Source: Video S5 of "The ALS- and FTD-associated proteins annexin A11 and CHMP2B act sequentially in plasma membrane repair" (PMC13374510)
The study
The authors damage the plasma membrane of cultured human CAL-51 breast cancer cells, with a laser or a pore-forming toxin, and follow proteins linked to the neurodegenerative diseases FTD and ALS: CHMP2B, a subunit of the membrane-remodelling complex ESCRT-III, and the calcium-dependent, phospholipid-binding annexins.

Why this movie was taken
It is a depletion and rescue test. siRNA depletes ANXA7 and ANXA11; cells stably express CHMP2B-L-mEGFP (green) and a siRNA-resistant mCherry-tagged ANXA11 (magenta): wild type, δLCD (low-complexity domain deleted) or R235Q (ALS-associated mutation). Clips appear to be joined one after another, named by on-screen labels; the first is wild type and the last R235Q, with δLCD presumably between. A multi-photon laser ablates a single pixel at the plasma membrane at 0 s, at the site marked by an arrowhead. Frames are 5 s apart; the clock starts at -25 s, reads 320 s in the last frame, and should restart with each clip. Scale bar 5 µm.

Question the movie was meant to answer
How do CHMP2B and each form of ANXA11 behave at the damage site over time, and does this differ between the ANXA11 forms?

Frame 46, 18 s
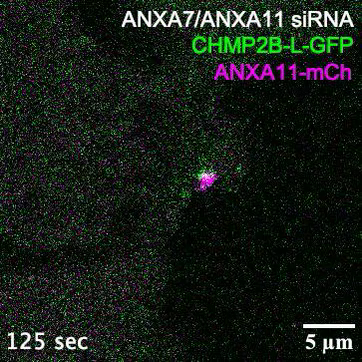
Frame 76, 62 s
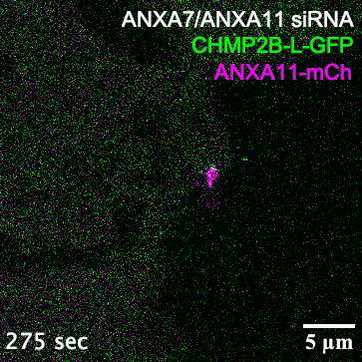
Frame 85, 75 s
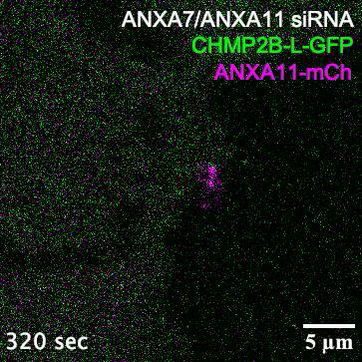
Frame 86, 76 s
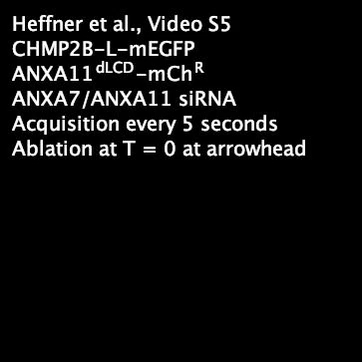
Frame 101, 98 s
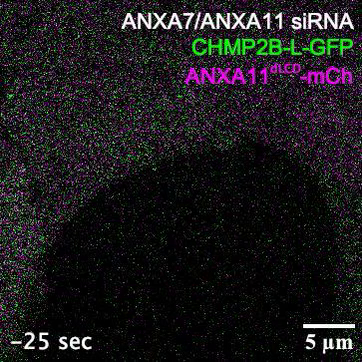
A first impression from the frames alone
Both ANXA11 mutants miss the wound, yet CHMP2B arrives on the same schedule. Seen: wild-type ANXA11 is a diffuse patch at 0 s and a compact spot by 5 s. δLCD and R235Q show no rise in the first 20 s and never form a cluster. CHMP2B still appears at about 20-25 s in all three cells. Known: the annexin core binds acidic phospholipids in calcium, so δLCD could have been expected to coat torn membrane, and R235Q keeps the low-complexity domain. Inference: stable accumulation needs both an intact N-terminal domain and a normal core, perhaps through multivalent clustering on membrane, and a disease mutation in the core gives the same recruitment defect as deleting the domain. CHMP2B nucleation must then use another calcium-sensing route, such as ALG-2, other annexins or residual endogenous protein. There is one cell per form.

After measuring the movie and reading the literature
Mutant annexin A11 misses wounds; CHMP2B arrives anyway
When the cell membrane is punctured, normal annexin A11 gathers at the hole within 5 seconds; in one cell each, two altered forms did not, yet the repair protein CHMP2B still arrived about 20 seconds after damage, as the paper itself reports.

What cannot be tested here comes first. The movie holds one cell per ANXA11 form, merged and compressed, so it can show timing but not cause.

A punctured membrane lets calcium in, and annexins bind the exposed acidic lipid. In the cell given back wild-type ANXA11, the protein forms a diffuse patch in the 0 s frame and a compact spot by 5 s. δLCD, which lacks the low-complexity domain, and R235Q, an ALS mutation in the folded core, do neither. At the arrow, wild type rises 3.3-fold at 0 s, while 0 of 2 mutant cells rise above their own reference by more than noise. Neither mutant crosses threshold by 20 s.

CHMP2B arrives regardless, at about 20 s in 3 of 3 cells; the 5 s sampling cannot rank them. It then leaves the wild-type wound and stays at both mutant wounds. Video S3 repeats the wild-type order in one clip. In Video S4, one siRNA cell without rescue gains CHMP2B puncta at about 15-25 s by eye.

One result goes against a wholly blank mutant channel. Red over the mutant CHMP2B patches rises up to 1.3-1.4-fold from 20-30 s, with a rim, and R235Q just reaches threshold at 25 s. I first read this as a colour-subsampling artefact, but a simulation did not reproduce the rim, and the S1 comparison cell carries a red membrane probe. Green labels do carry red, and the paper's mCherry panels look blank. The rim remains unsettled; it does not affect the first 20 s.

The interpretation is half right. The need for both the low-complexity domain and a calcium-binding core is the paper's conclusion: it reports no recruitment of R235Q, R456H or δLCD and almost none of a calcium-site mutant. Core misfolding of R235Q is plausible but inferred. The proposal that CHMP2B must follow another calcium-sensing route is not supported: external calcium removal did not affect its recruitment. Internal calcium and incomplete knockdown remain open.

The paper states the finding almost word for word ("still recruited on schedule") and plots it in Figs 4G-H and S4D-E; Fig. S5 shows another R235Q cell. Earlier work instead found that ANXA7 loss impairs CHMP4B recruitment. That disagreement is interesting but not decided by this movie. The finding is real and already reported, with nothing new left in the observation itself.

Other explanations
1. Mutants recruited early but invisible through low expression or display. Against: diffuse mutant red is present, the same test finds WT, and the paper scores 0% for both mutants. Expression was not matched by me. About 3%.

2. Late, weak mutant association with the CHMP2B patch. For: red rises from 20-30 s and forms a rim that the subsampling simulation did not reproduce. Against: it starts with green, green labels also carry red, and the paper's R235Q and δLCD mCherry-only panels look blank. About 8%; it would not alter the first 20 s.

3. Mutant wounds smaller or unopened. Against: CHMP2B area above threshold at 50 s is 858 and 1754 px against 654 px in WT. About 2%.

4. Residual endogenous ANXA7/ANXA11 nucleates CHMP2B. The blot shows strong, not provably complete, depletion; calcium-free medium and hexanediol block ANXA11 without affecting CHMP2B recruitment. About 10% for some contribution.

5. ALG-2 or another calcium sensor nucleates CHMP2B. ALG-2 does accumulate before CHMP2B, but the calcium-free result argues against dependence on calcium entry. About 15%.

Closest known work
Nearest: PMC13374510 (source; opened). Same finding, quantified over many wounds. Nothing in the observation is left as new.

PMC6491720 (opened): ANXA7 in laser injury, with an N-terminal deletion (ΔN99) and ANXA7 CRISPR cells. Same: annexin and ESCRT-III in wound repair. Differs: there CHMP4B recruitment is impaired without ANXA7.

PMC13486606 (opened): sorcin couples ANXA11 to ESCRT-III assembly. Differs: ESCRT-III arrival depends on the annexin route; no R235Q or δLCD test in the passages returned.

PMC7226064 (opened): structural reasons for R235Q instability; no wounds.

PMC6890474 (search result only): LCD phase separation and ANXA11 tethering on lysosomes.

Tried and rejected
Rim as pure colour subsampling: tested, not reproduced, so my first explanation is withdrawn as sole cause. S1 rim as a no-ANXA11 control: rejected, that cell has a red membrane probe. R235Q brightening at 0 s: global, reference patch 1.35x. Earlier CHMP2B onset in WT: 1 grey level over threshold. Automatic onset in the S4 siRNA clip: spoiled by propidium dye.

